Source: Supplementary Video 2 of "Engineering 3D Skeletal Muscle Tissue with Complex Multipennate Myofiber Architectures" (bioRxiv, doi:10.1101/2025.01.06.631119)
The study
The authors 3D print acellular collagen I scaffolds whose filaments are laid out like different muscle architectures, cast C2C12 mouse myoblasts in a collagen/Matrigel gel around them, anchor the tissues on two PDMS posts, and test their structure and function.

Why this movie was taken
It is part of the functional testing, with one movie per architecture. This one is a representative unipennate tissue (filaments designed at 30° to the long axis), cultured about 14 days before imaging. Grey signal is the calcium dye Cal 520 AM (brighter when calcium rises). Single top view on an epifluorescence stereomicroscope at 37°C, acquired at 100 frames per second. Platinum electrodes deliver 10 ms, 90 V field pulses at 1, 5, 10 and 20 Hz; the printed label gives the frequency. No clock is printed, the playback speed is not stated, and many frames are repeats. In the last frame the label and scale bar are dimmed too, which suggests a video fade. Scale bar 1 mm.

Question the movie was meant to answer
How do the calcium signal and the tissue behave during field stimulation at each frequency, and where in the tissue?

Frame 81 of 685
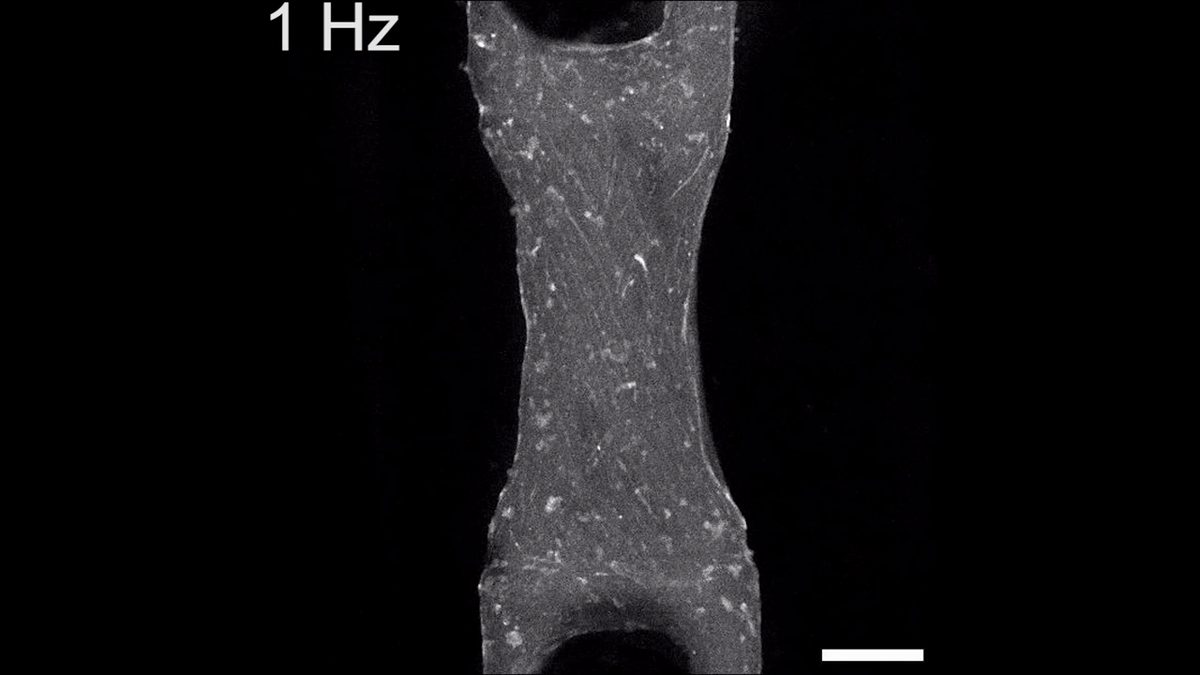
This is an engineered muscle: C2C12 myoblasts, cultured for about two weeks in a collagen/Matrigel gel around printed collagen filaments, should by now have fused into multinucleated myotubes. Their pull against the two anchoring posts has probably drawn the gel into its waisted band, about 1.7 mm across at mid-length and broader where it wraps each post.

In skeletal muscle generally, a field pulse depolarises the myotube membrane, voltage sensors open ryanodine receptors, and the sarcoplasmic reticulum releases calcium, which frees actin for myosin until SERCA pumps it back. Cal 520 reports the calcium, while tissue displacement reports the force. Raising the rate from 1 to 20 Hz shortens the interval between pulses from 1 s to 50 ms, testing whether myotubes can clear calcium and relax before the next pulse.

Here, under the 1 Hz label, the myotubes appear to be at rest between pulses: Cal 520 is dim and fairly even from post to post, though one frame cannot set the baseline. Faint oblique streaks in the upper half and waist are probably myotubes following the 30° filaments, while others run along the free edges. The scattered bright spots are probably rounded, unfused or dying cells with high calcium or heavy dye loading.

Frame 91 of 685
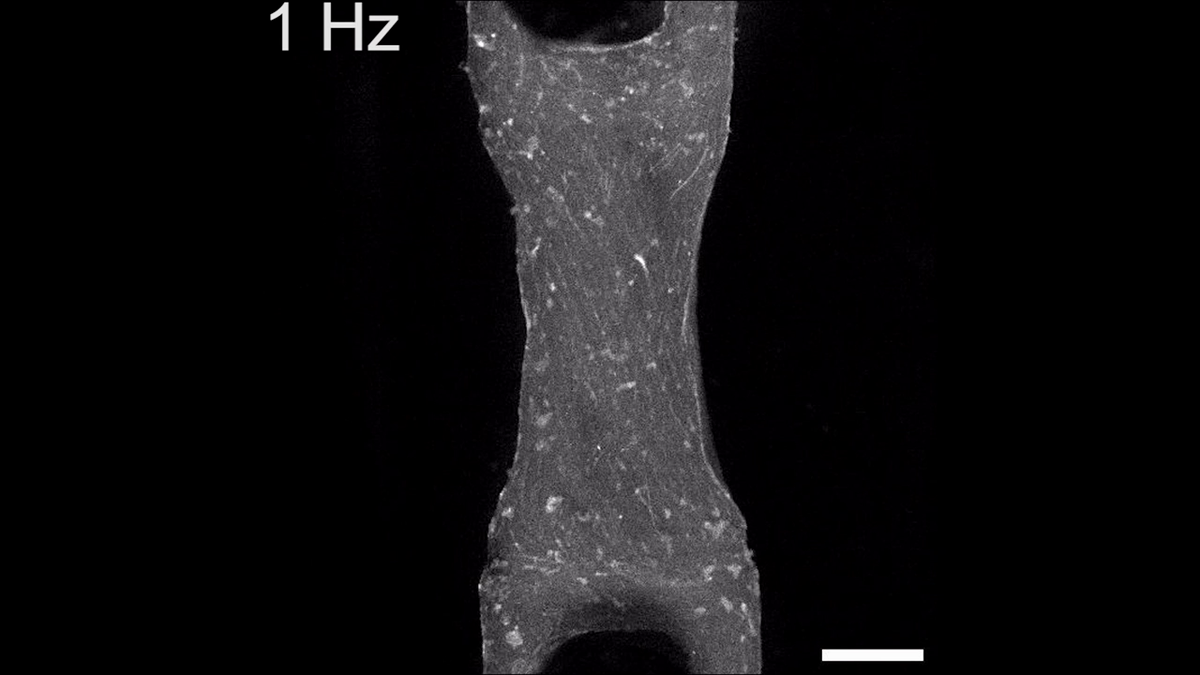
Myotubes fire calcium transients on their own here, without a pulse and without moving the tissue. The clearest come from the bundle along one free edge: twice, about six video frames apart, Cal 520 lights the whole margin from shoulder to lower waist and falls back within about two frames, reaching roughly a fifth more than its resting brightness. Because the length of the edge lights as a unit, its fibres are probably coupled or are one long myotube; which of these cannot be told from above.

Elsewhere, thin oblique streaks brighten and fade independently. The pair above the waist largely fades, a short one below the brightest cell disappears, and a curved one at the shoulder dims and returns. The compact bright cells stay nearly constant and the waist as a whole does not change, so illumination or dye is not the cause, although image noise makes the faintest streaks uncertain.

A field pulse should depolarise myotubes on both edges and in the waist together. Nothing of that kind happens, and the two shoulders keep their distance to within about 2 µm. This is spontaneous activity, known in engineered muscle from other cells (PMC5760720), in too few fibres to shorten the tissue measurably.

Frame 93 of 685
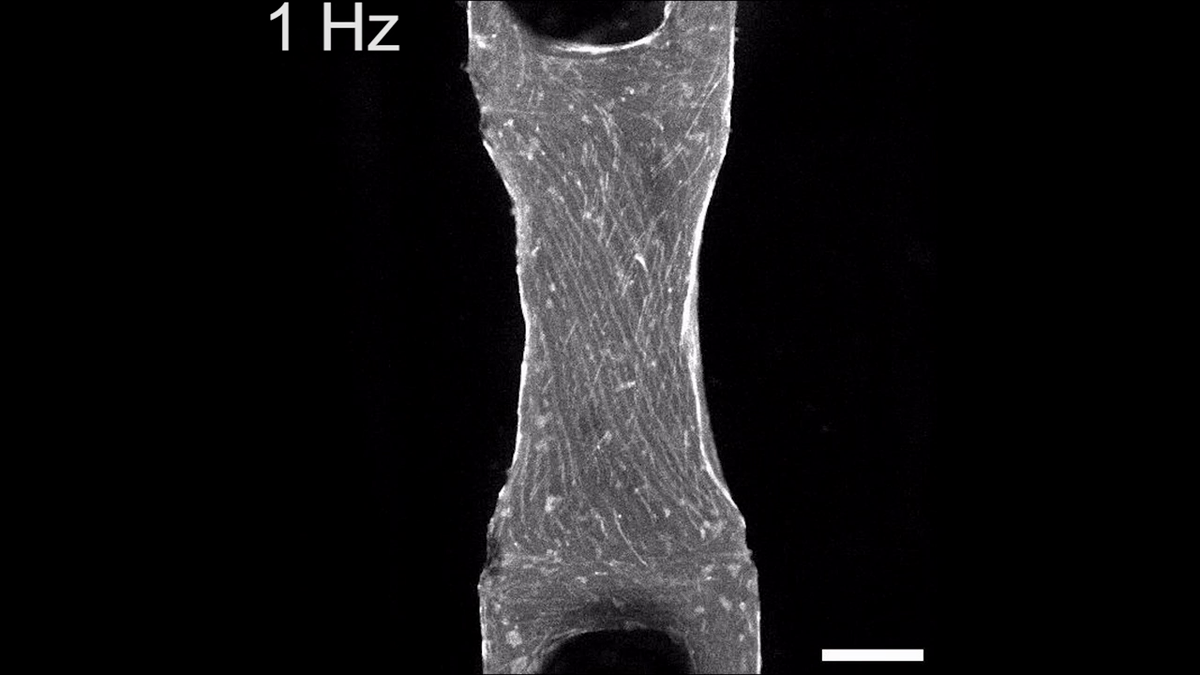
The first collective response arrives: myotubes from post to post release calcium together. Cal 520 rises within one video frame and stays high in the next, with no wave crossing the tissue. Such synchrony suggests that a field pulse, though unmarked, depolarised each myotube directly and opened its ryanodine receptors, rather than activity spreading from cell to cell.

The transient reveals many myotubes that were nearly invisible at rest. Most in the waist run parallel, at up to about 30° to the long axis, matching the printed design, though a minority near one shoulder and edge slant the opposite way. Others follow the free edges and curve around the posts. The edges brighten most, about three times as much as the waist, probably because myotubes are dense or overlap there.

The compact bright cells barely change above their surroundings, supporting the idea that they are unfused or dying cells lacking excitation–calcium coupling.

The myotubes have already begun to contract. Landmark cells at the two shoulders move toward each other by about 12 µm in total, while mid-waist hardly moves. Opposite motion of the two ends is shortening rather than drift. It is small because both posts resist it.

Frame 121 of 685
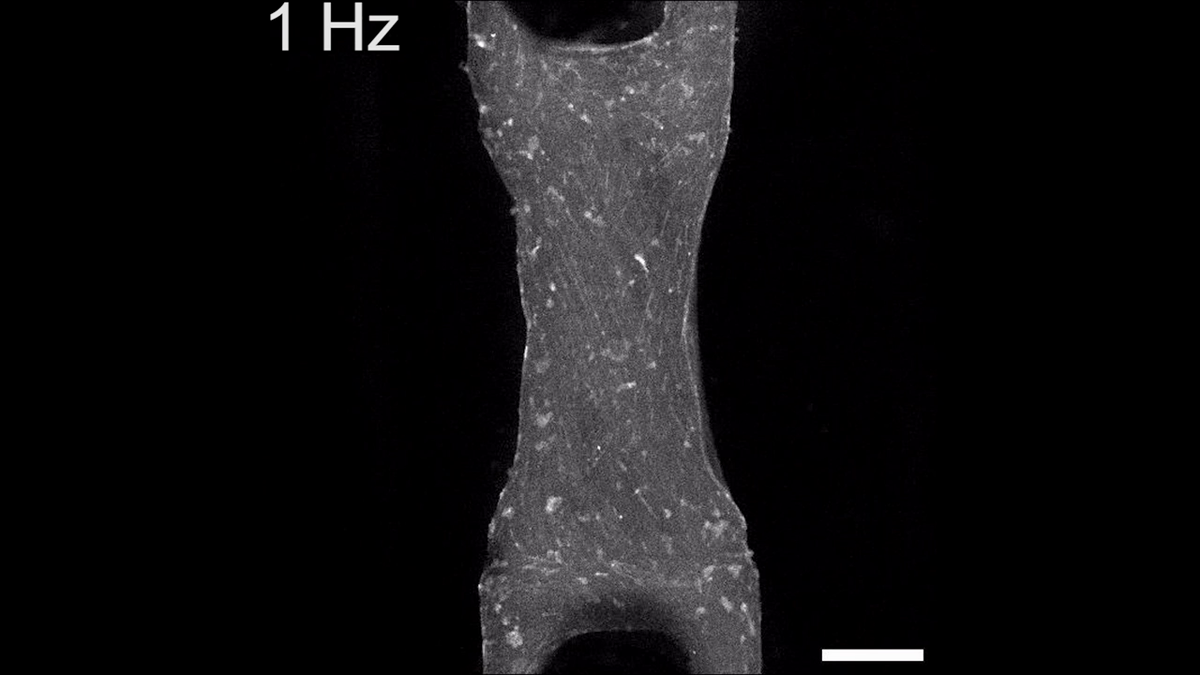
The myotubes finish their first twitch: calcium is cleared, then force falls. Cal 520 along the oblique waist fibres loses most of its rise within six video frames, as expected once release channels shut and SERCA pumps calcium back. Shortening lags behind. It peaks at about 18 µm between the shoulders, around 0.3–0.4% of the tissue, when calcium is already falling, then drops to a few micrometres by the time calcium is near rest. The post rims also move closer by about 15 µm and return, so the anchors yield slightly. This lag fits cross-bridges and the stretched gel relaxing after calcium is gone.

Eight frames after the pulse response begins, both free edges, the opposite-slanting shoulder strand and a subset of waist fibres brighten again, to about a quarter of the first rise. These myotubes probably re-fire, as an afterdischarge or spontaneously; one such event cannot tell which. No second twitch of clear size accompanies it. The bundle along the brightest edge then fires alone twice more, at about the spacing seen before the pulse.

Most myotubes end with low calcium, and the shoulders are back at their resting distance.

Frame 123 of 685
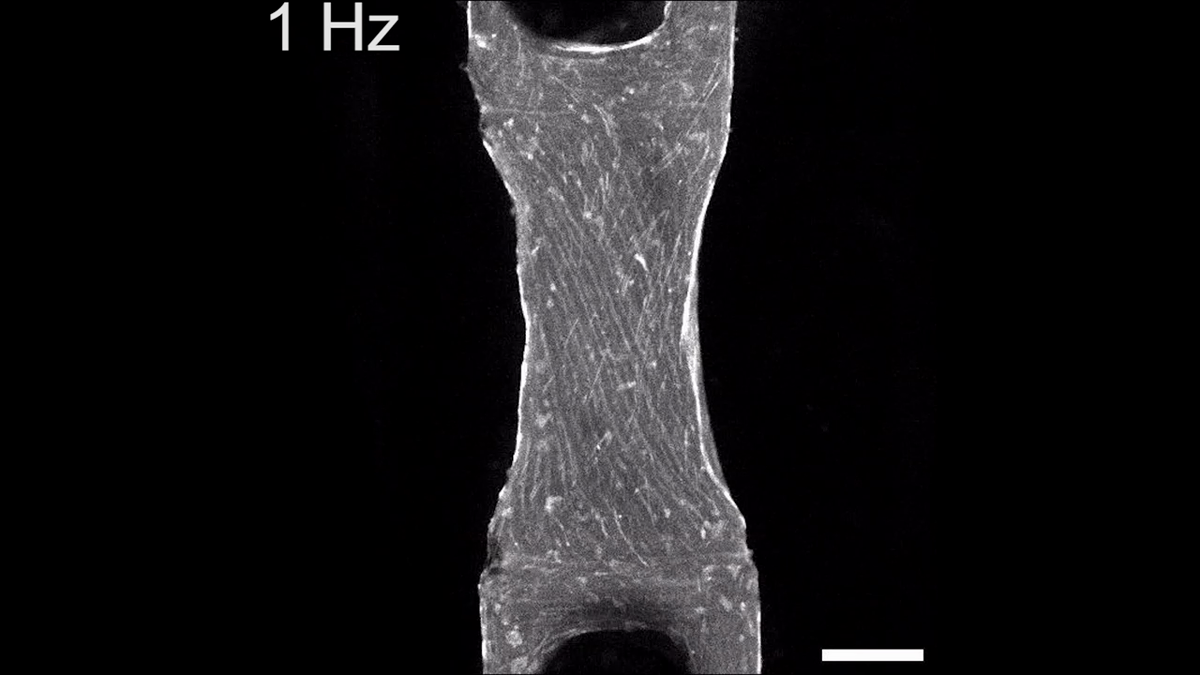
The myotubes fire together a second time, so their calcium stores had refilled enough for another strong release. Between these closely spaced frames, Cal 520 jumps from near rest to bright along the waist, both free edges and the post rims, with no visible wavefront. This onset comes about 30 video frames after the first. Regular 1 Hz pacing would give that spacing if playback is real time at 30 frames per second, but two responses cannot prove the rhythm.

The pattern matches the first response: parallel oblique waist fibres, an opposite-slanting minority, and brightest signal along the free edges, where a broad bundle lights up at mid-waist. The rise is nearly as large as the first, which suggests that pulses recruit much the same myotubes each time. Compact bright cells again change little.

The rise is far faster than the earlier decline, as expected when ryanodine receptors open quickly and SERCA pumps calcium back slowly. Contraction starts at once: the shoulders have drawn together by about 8 µm, against a resting scatter of 1–2 µm, and shortening is probably still developing while calcium is at its height.

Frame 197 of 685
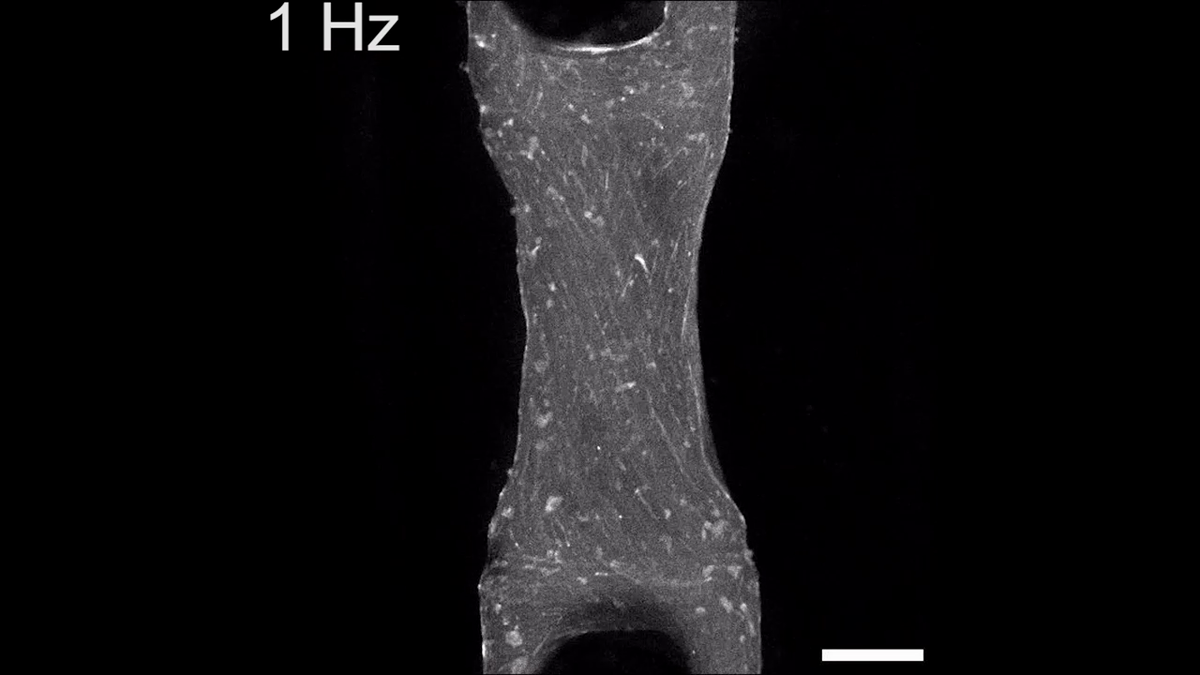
The myotubes follow a regular 1 Hz drive, twitching and recovering fully each time. After the second response peaks at about 18 µm of shortening, two more collective releases follow about 30 video frames apart. Both recruit the same oblique waist fibres, free edges and post rims, each with an undiminished calcium rise and 17–18 µm of shortening. The sarcoplasmic reticulum therefore refills completely between pulses. Four evenly spaced responses make real-time playback near 30 frames per second very likely, so calcium has mostly cleared in about 0.2 s.

All three of these responses are followed by a smaller rise eight frames after onset, about 0.25 s later, as the first was. It lights the brightest free edge and a subset of waist fibres that changes from beat to beat. Such fixed timing is unlikely for independent spontaneous firing. It points to an afterdischarge, in which some myotubes fire again after the pulse, perhaps because their membranes repolarise slowly or remain hyperexcitable.

Between pulses, the edge bundle also flashes alone, which looks spontaneous. Now only a few oblique fibres remain faintly lit, the shoulders are back at their resting distance, and the next pulse has not come.

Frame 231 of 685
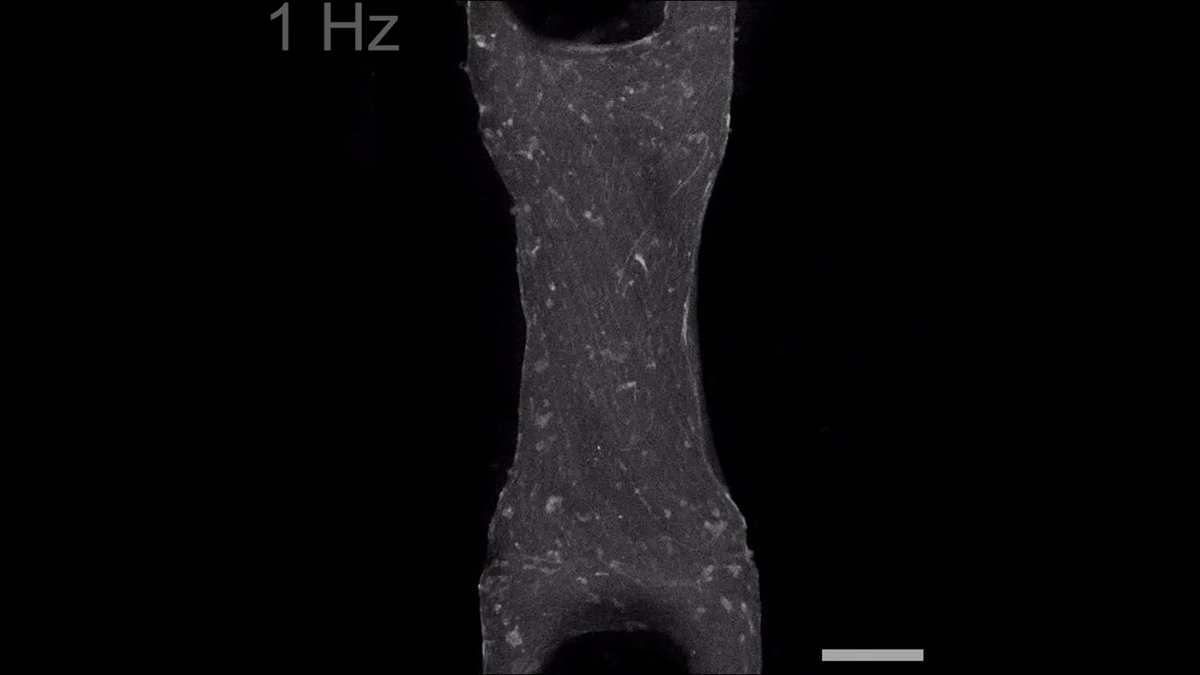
The myotubes answer a fifth pulse as strongly as the first, and only then does the video fade. Cal 520 jumps about 30 frames after the fourth response along the oblique waist fibres, both free edges and the post rims, to the same height as before. The shoulders draw together by about 17 µm one step later and relax again. Pacing is therefore steady through the whole recording, with no sign of fatigue: at 1 s intervals these cells have time to restore both calcium and length.

Before that pulse, the mid-waist edge bundle fires alone, while the waist and the opposite edge stay at rest. After it, calcium returns close to baseline within about six frames, and a weaker glow along the edge, the slanting shoulder strand and scattered waist fibres follows at the usual delay of about eight frames, continuing the probable afterdischarge.

The darkening that follows is not calcium clearance: the label, scale bar and non-responsive compact cells dim too. A streak beside the brightest cell and a fibre at the nearby shoulder still stand out in the fading view, so some single myotubes remain active.

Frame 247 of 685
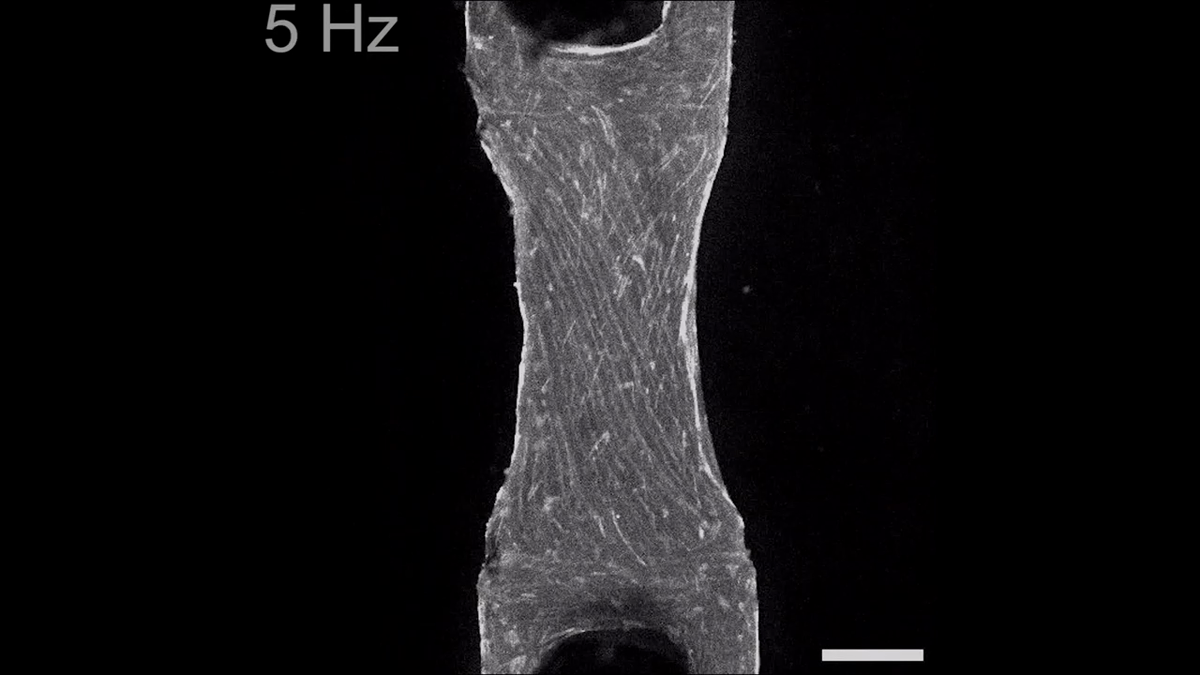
In what is now a separate 5 Hz recording, the myotubes start rested and then release calcium together. As the video fades in, the oblique waist fibres are dim, so the printed label does not mean pacing has begun. The mid-waist edge bundle fires once along the whole margin and falls quiet, and the slanting shoulder fibre lights as it does so, suggesting that single myotubes keep firing spontaneously.

Cal 520 then jumps along the 30° fibres, free edges and post rims within about three video frames. The fade-in cannot explain this, because the compact cells brighten far less. The same broad set of fibres responds as at 1 Hz, so the tissue remains excitable, though the display is scaled differently and amplitudes cannot be compared.

This is probably the first pulse of the train, so it cannot yet show summation. Pulses 200 ms apart should arrive about when the 1 Hz transient was close to baseline, but during its after-rise, so calcium may not fully clear between them. Contraction is just starting: the shoulders have moved together by roughly 9 µm, only a few times the uncertainty at this stage of the fade-in.

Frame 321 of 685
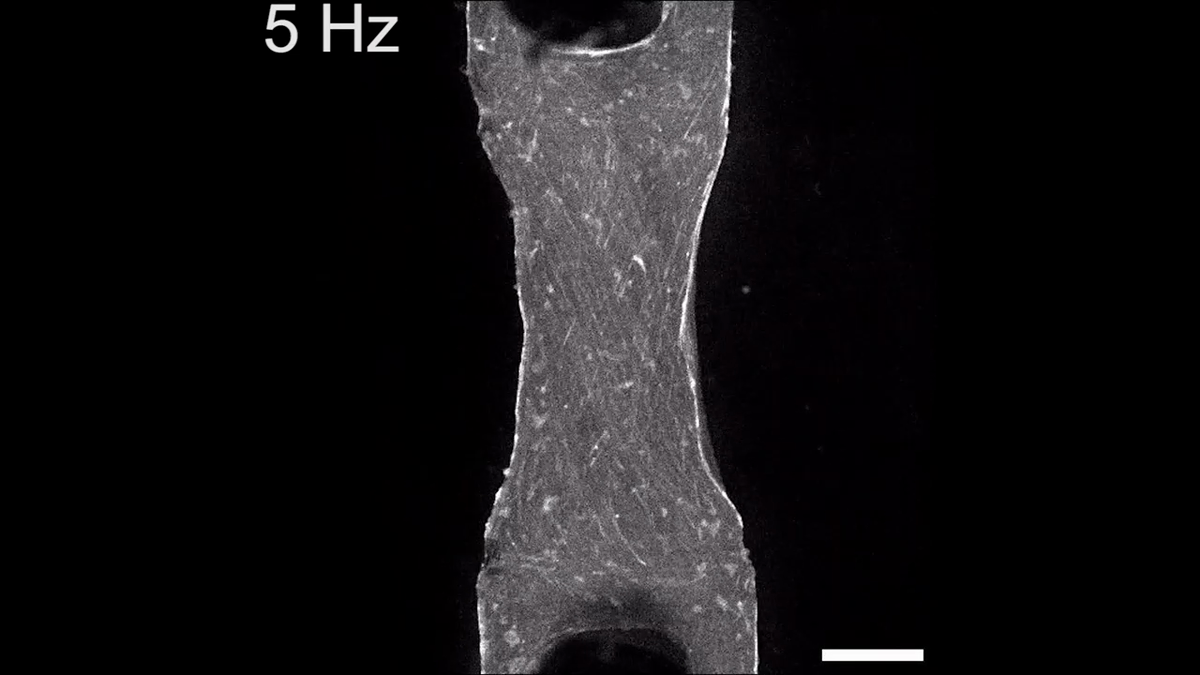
The myotubes follow the 5 Hz train pulse by pulse, and their twitches add up. Cal 520 rises and falls about every six video frames, or 200 ms at real-time playback, along the oblique waist fibres, both free edges and the shoulders. The peaks are steady, but calcium falls only part of the way. Early in the train the troughs keep almost half of the rise above rest, and later about a third. SERCA therefore does not finish before the next release, and the repeated dimming is the trough of each cycle rather than an end to pacing. The deepening troughs suggest slightly faster clearance or less release per pulse as the train goes on.

Force sums more than calcium. Shortening climbs over the first few pulses to about 40 µm between the shoulders, more than twice a single 1 Hz twitch, and then ripples by about 10–14 µm without returning to resting length. This is an unfused tetanus: relaxation is slower than calcium clearance, so each twitch starts before the last has ended. By the end of this stretch, shortening swings between about 27 and 36 µm.

The compact cells barely change above their surroundings. The brightest edge shows the largest swings, and the frame here falls at a trough.

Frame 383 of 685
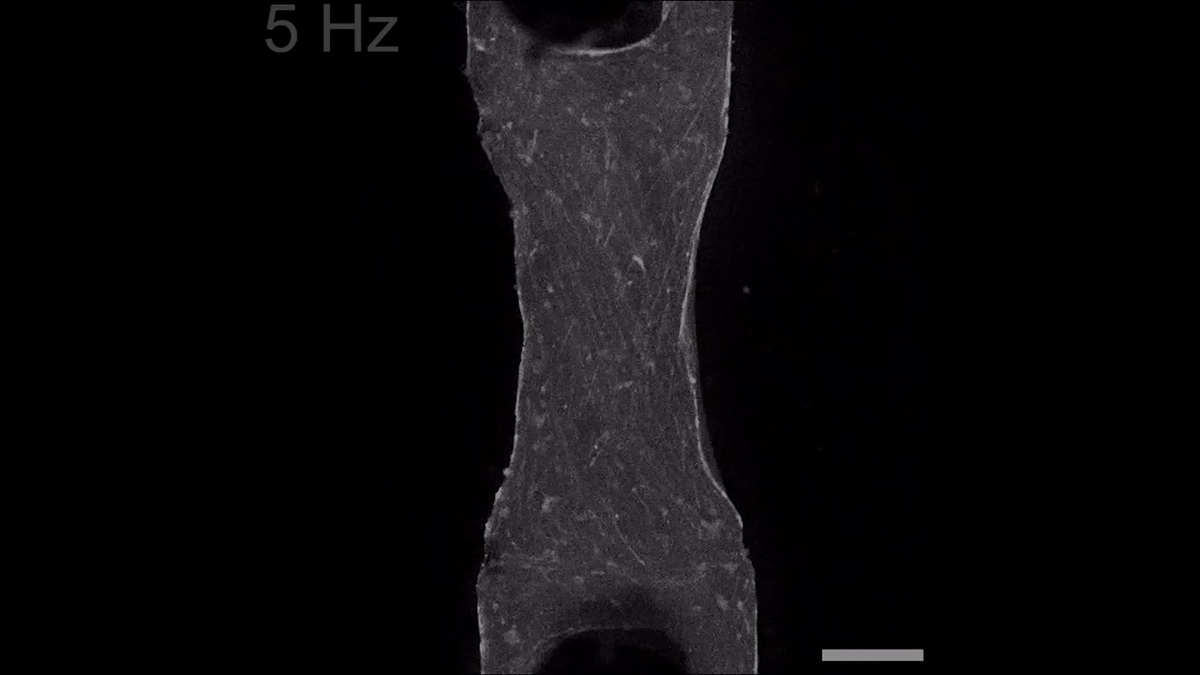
The myotubes keep following the 5 Hz pulses to the end of this recording. Cal 520 continues to peak and dip about every six video frames along the 30° waist fibres, free edges and shoulder strands, with no pause. Peaks are almost as high as at the start, so release per pulse is well preserved, while the troughs come closer to rest: the waist now loses roughly three quarters of its rise between pulses. Clearance between pulses has therefore improved, or less calcium is left over from each release. The compact cells change much less, so illumination cannot explain these cycles.

The tissue still contracts as an unfused tetanus. Shortening swings between about 20 and 37 µm, so the shoulders never return to resting distance, and its troughs have sunk together with those of calcium. Mechanical relaxation thus stays incomplete at 200 ms even though calcium is nearly cleared.

The label and scale bar then dim as the video fades. Allowing for that fade, the calcium cycle still goes on, so the darkening is not recovery and this recording does not show how the tissue relaxes after the train.

